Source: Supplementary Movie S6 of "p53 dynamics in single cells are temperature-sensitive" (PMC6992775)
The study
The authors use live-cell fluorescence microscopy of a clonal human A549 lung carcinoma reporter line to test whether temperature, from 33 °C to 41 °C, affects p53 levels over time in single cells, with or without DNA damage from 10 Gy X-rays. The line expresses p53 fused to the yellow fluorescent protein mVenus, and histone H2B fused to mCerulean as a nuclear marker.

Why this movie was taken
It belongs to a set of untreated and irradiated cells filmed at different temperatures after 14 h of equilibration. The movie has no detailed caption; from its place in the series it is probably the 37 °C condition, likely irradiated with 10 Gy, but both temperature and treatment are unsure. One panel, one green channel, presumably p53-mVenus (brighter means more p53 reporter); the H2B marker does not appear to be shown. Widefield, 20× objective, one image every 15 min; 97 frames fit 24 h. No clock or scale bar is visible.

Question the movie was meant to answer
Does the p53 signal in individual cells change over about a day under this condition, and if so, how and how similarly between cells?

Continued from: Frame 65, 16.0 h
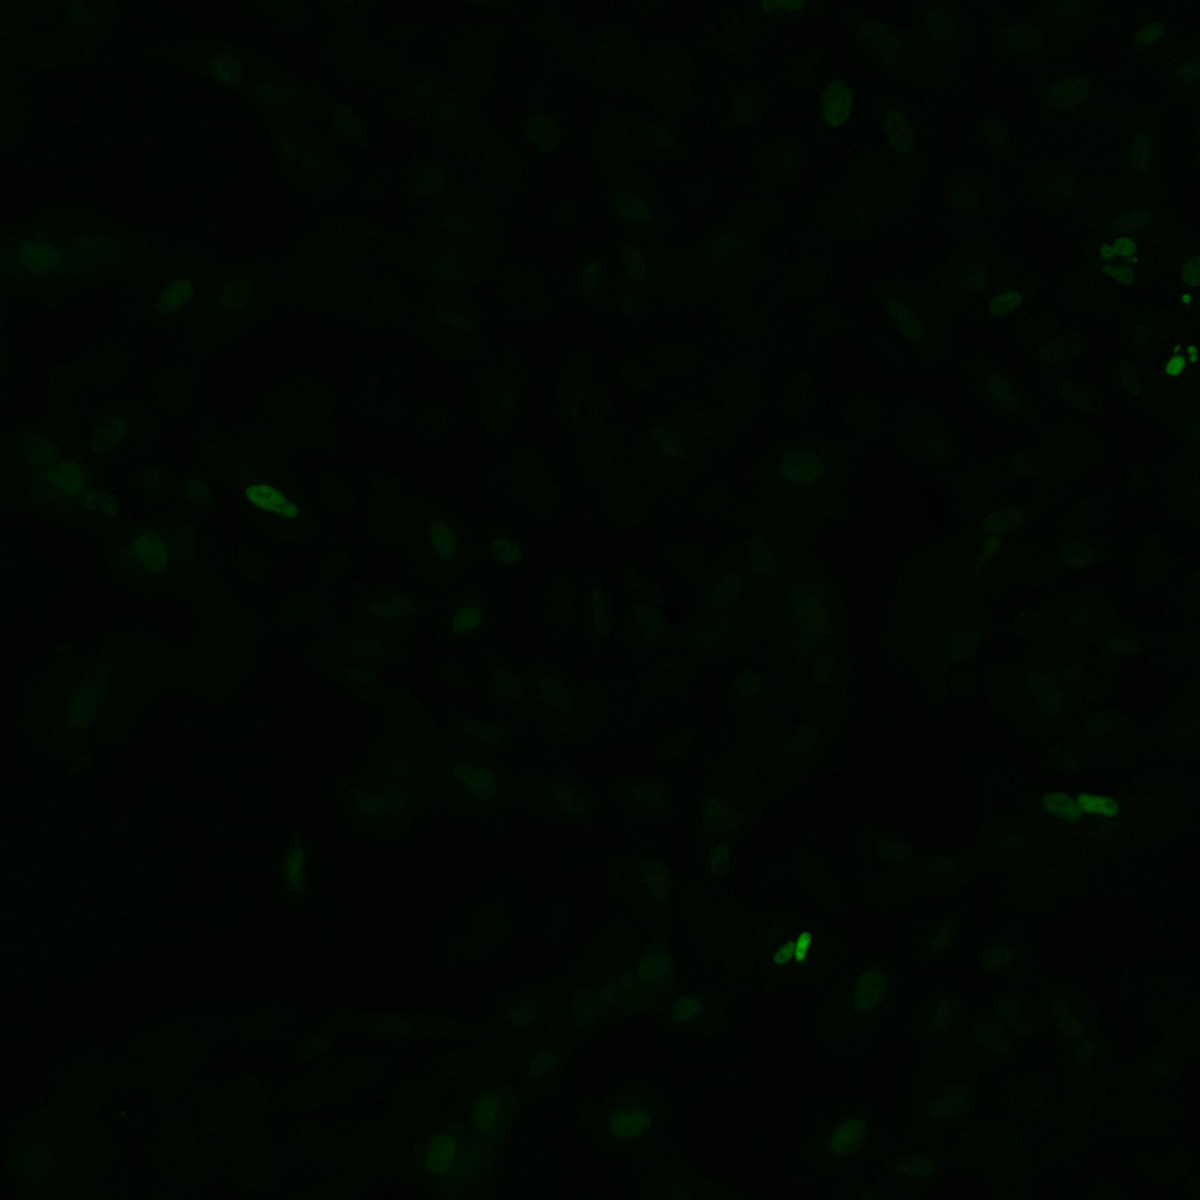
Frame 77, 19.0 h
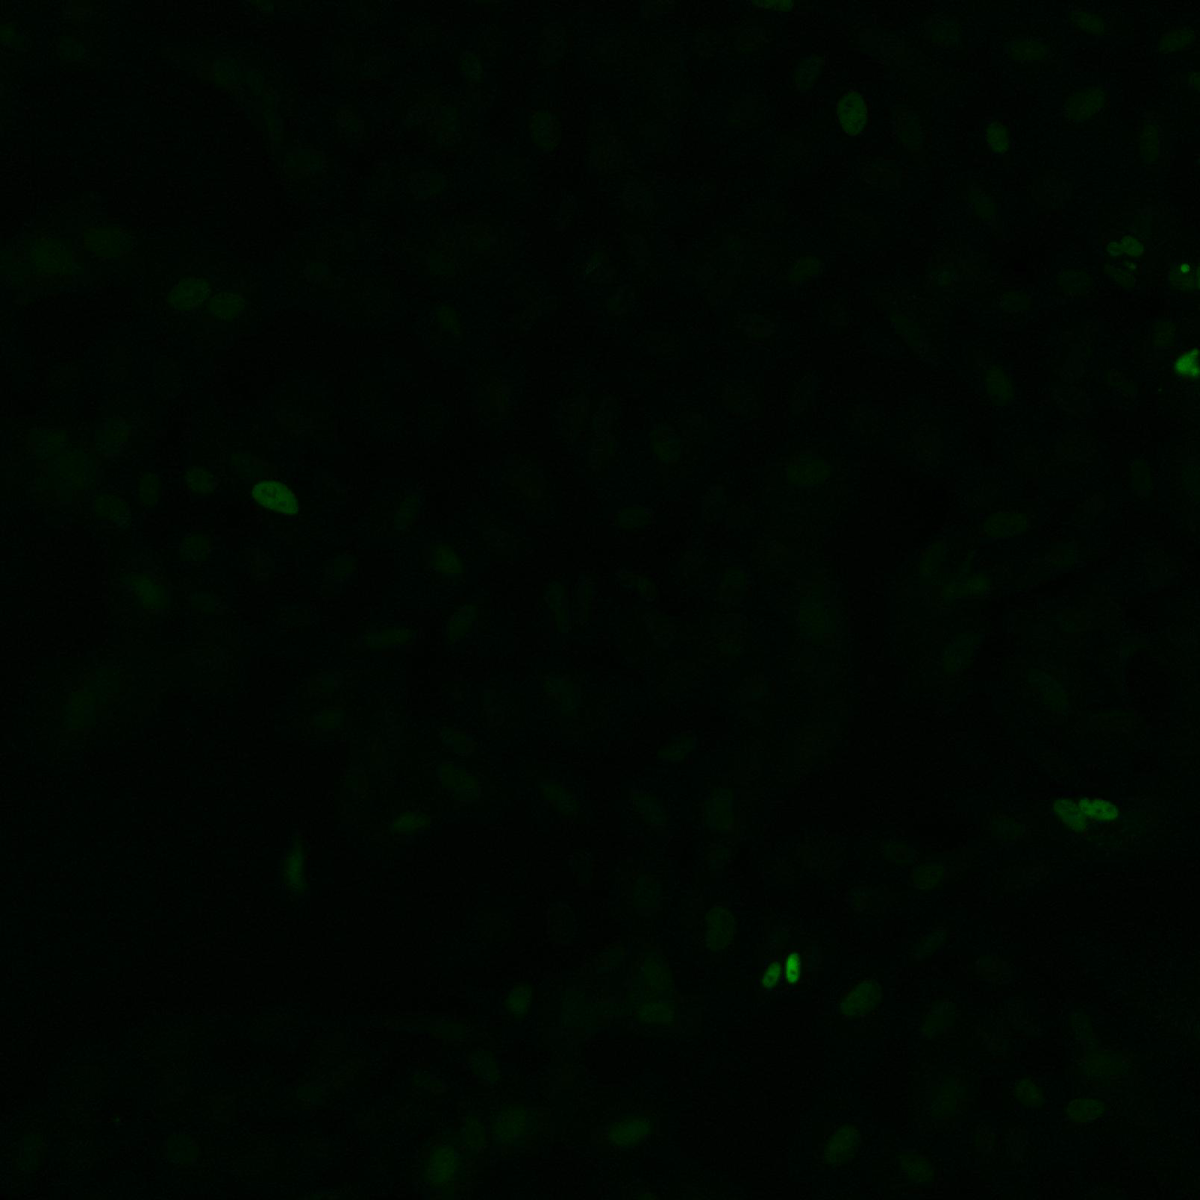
Most cells are now back at low p53, with weak, scattered pulses, as expected if breaks are being repaired and MDM2 again dominates, or if out-of-phase pulses average out. The upper-right nucleus that peaked near 16 h falls almost to background by about 17.5 h, and p53-mVenus also fades in two nuclei at the central colony's lower left and in the large oval above its right side. Against this trend, the small, nearly stationary upper-right nucleus rises again from about 17 h to a crest near 18.5 h, about 4.2 h after its last, so its loop keeps both rhythm and most of its amplitude. Bleaching therefore cannot be the main reason that other cells are dim.

The fragmented upper-right nucleus keeps losing p53 and is now at about a quarter of its 10 h level, so its long high phase is ending. The small adjacent nuclei move slightly apart and keep unequal p53, and the pair farther right also stays high. The left-colony nucleus becomes a smooth, broader oval by about 17.5 h; its lobe was therefore temporary, more likely deformation or overlap than lasting fragmentation. Its modest dimming may partly reflect spreading.

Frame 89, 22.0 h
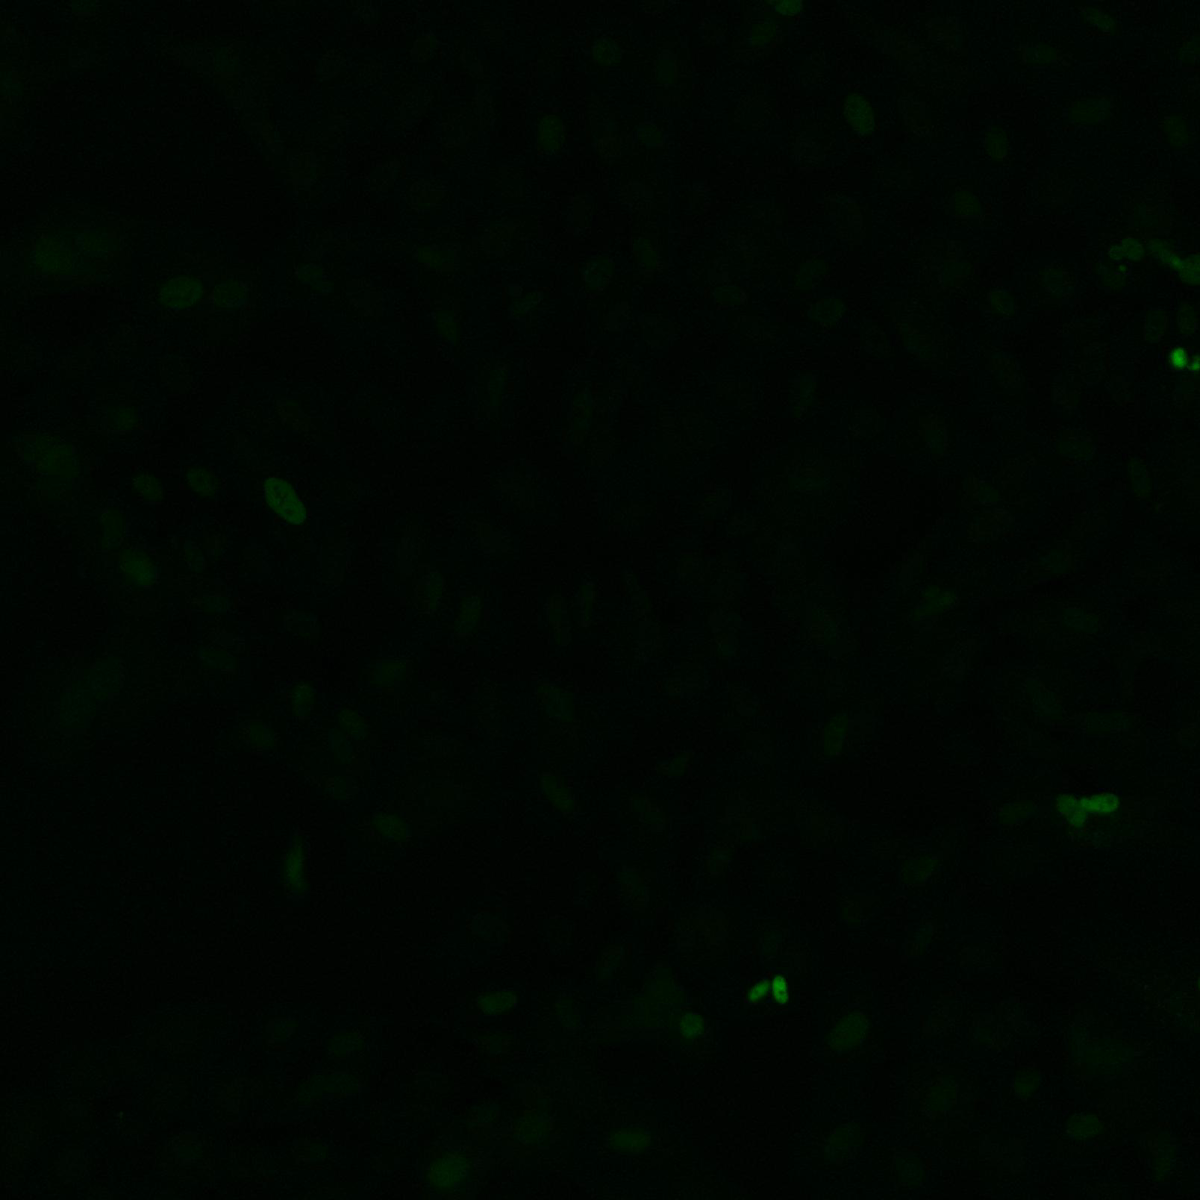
P53 stays low in most cells, with MDM2-driven degradation probably still dominant, but local pulses continue. The small upper-right nucleus that crested near 18.5 h falls to about a third by 21 h, completing another pulse, and the large oval nearby fades more gradually. In the far-left pair, one nucleus keeps p53-mVenus until about 21 h while its neighbour sinks, so even adjacent cells run separate loops. Weak gains appear in a nucleus at the central colony's right edge and in a few upper-colony nuclei, too faint to count as full pulses. A small nucleus by the lower gap brightens between about 20.5 and 22.0 h: its total signal roughly triples while its area hardly changes, so it is probably accumulating p53 rather than merely compacting.

The small pair still resists shut-off, but its brighter member dims slightly, narrowing the difference between them. The left-colony nucleus lengthens and dims, probably partly through flattening. At the right edge, a p53-rich body becomes compact and rounded beside smaller bodies, perhaps a fragmenting nucleus, though death is not established.

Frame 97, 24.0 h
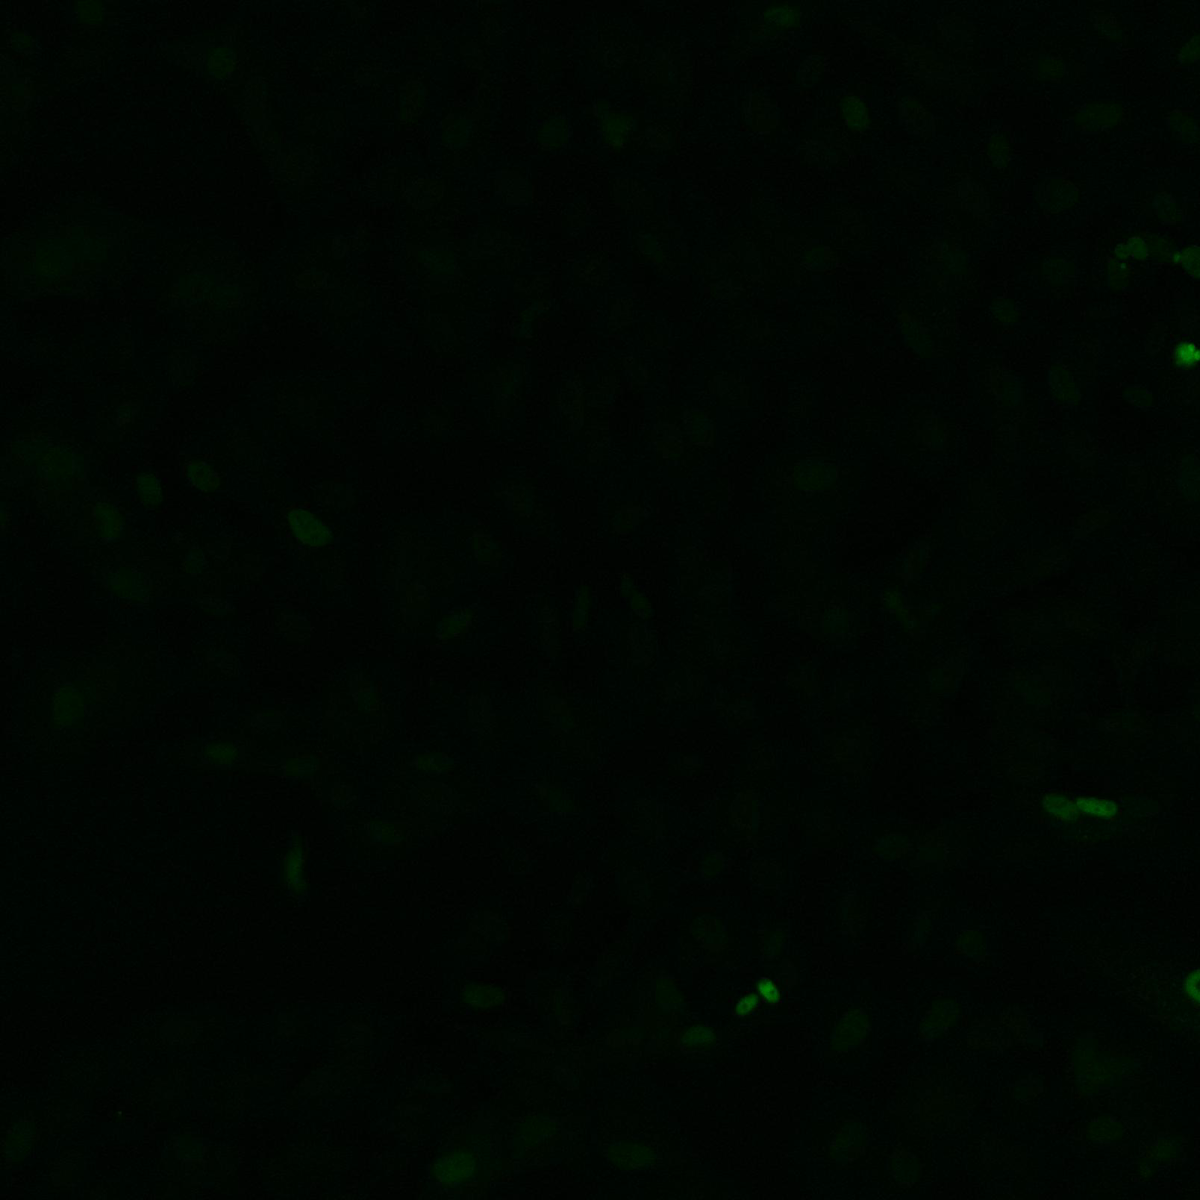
Most cells end the day with little p53, probably because degradation again keeps pace with synthesis as damage signalling weakens. The remaining bright nucleus of the far-left pair completes a decline that began near 21 h, losing most of its p53-mVenus between 22.0 and 23.2 h. That is compatible with MDM2-driven turnover, but defocus may contribute. The left-colony nucleus dims more gradually as it moves and loses internal detail. The small, nearly stationary upper-right nucleus makes one more weak rise near 23 h, still about 4 h after its last.

The small nucleus by the lower gap elongates but keeps most of its signal to 24.0 h, supporting a real gain in p53. The small adjacent pair turns but stays p53-rich, and the pair farther right resolves into two elongated nuclei, the left one dimmer. A p53-rich body with a dark centre enters at the right edge from about 23.2 h, so its brightness there is not a new rise.

Overall, a shared first pulse gave way to weaker pulses about 4 h apart whose timing spread between cells, with a few persistently high cells and no division after the first half hour. This strongly favours a DNA damage response, though one movie cannot establish dose or a temperature effect.

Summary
P53 levels reflect the balance between steady synthesis and MDM2-driven degradation. In other work, DNA damage activates ATM and Chk2, which stabilise p53; p53 then induces MDM2 and Wip1, which bring it down after a delay. Here most cells began with little p53-mVenus and accumulated it in their nuclei together from the first images, peaking at about 2.5 to 3 h and falling to a shared low near 5.0 h. A second, lower pulse crested near 7 h with a low near 9 h, and a third, weaker one crested near 10.5 h. Total light rose and fell with the nuclei, so focus is not the cause. Afterwards pulses continued in single cells but were smaller and spread in time, so the population settled at low p53 by 19 to 24 h. A few cells broke the pattern: the brighter of one small pair of nuclei rose for about 7.5 h and stayed high, and a large oval peaked 1.5 h late. No cell was seen to divide after the first half hour, which fits damage-induced arrest.

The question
Yes. p53 rises and falls repeatedly, first together and then increasingly out of step. Among nuclei followed over the first 9 h, nearly nine in ten show a first peak (median 2.8 h) and almost two thirds a second (median 7.0 h); peaks in single nuclei lie about 4.2 h apart (middle half 3.8 to 5.2 h). The scatter of peak times grows from about 0.7 h in the first pulse to 1.0 h in the third. One nearly stationary nucleus crested at about 2.8, 10.0, 14.2 and 18.5 h, with weaker rises near 6 and 23 h. In other work a single damaging dose gives a synchronous first pulse that loses synchrony by the second (PMC11965341), with a period near 5 h (PMC5394551); the slightly shorter interval here could reflect cell line, dose or temperature. Bleaching is minor, since one pair of nuclei held steady from about 8 to 24 h. The conclusion that the cells were irradiated is supported by companion Supplementary Movies S1, S3, S5 and S7, which show no such shared first pulse; in S5 and S7 cells clearly keep rounding up and dividing. Movie S10 also shows a strong shared rise, but it lasts about 8 h and does not pulse. Because conditions are not labelled, no temperature can be assigned from the movies alone, and crowding and migration still limit pulse counts in many cells.

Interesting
First, two pairs of adjacent nuclei keep high p53 to 24 h without pulsing, and the members of each pair are unequal for much of the movie. The brighter small nucleus climbs more than sixfold between 1.8 and 7.8 h, then slowly loses about a third. They may be sister cells, or binucleate cells, with unrepaired damage or weak MDM2 feedback. Persistence is clear; the cause is uncertain, since compact nuclei concentrate the reporter. Normalising p53-mVenus to H2B, marking membranes, and staining for γH2AX, MDM2 and p21 would test this.

Second, a cluster of p53-containing bodies in the upper right stretches into a row and regathers. Its signal roughly triples between 4.5 and 10 h, then falls to about a quarter by 19 h, a single slow rise and fall instead of pulses. It may be one multilobed or micronucleated nucleus after faulty mitosis, with moderate confidence. H2B and lamin imaging, with earlier filming, would show its origin.

Third, cells with high p53 keep migrating: the tip cell extended into the gap while bright and appeared to bridge it after dimming. High p53 therefore does not prevent movement, fairly surely; whether it alters speed needs tracking with and without p53.

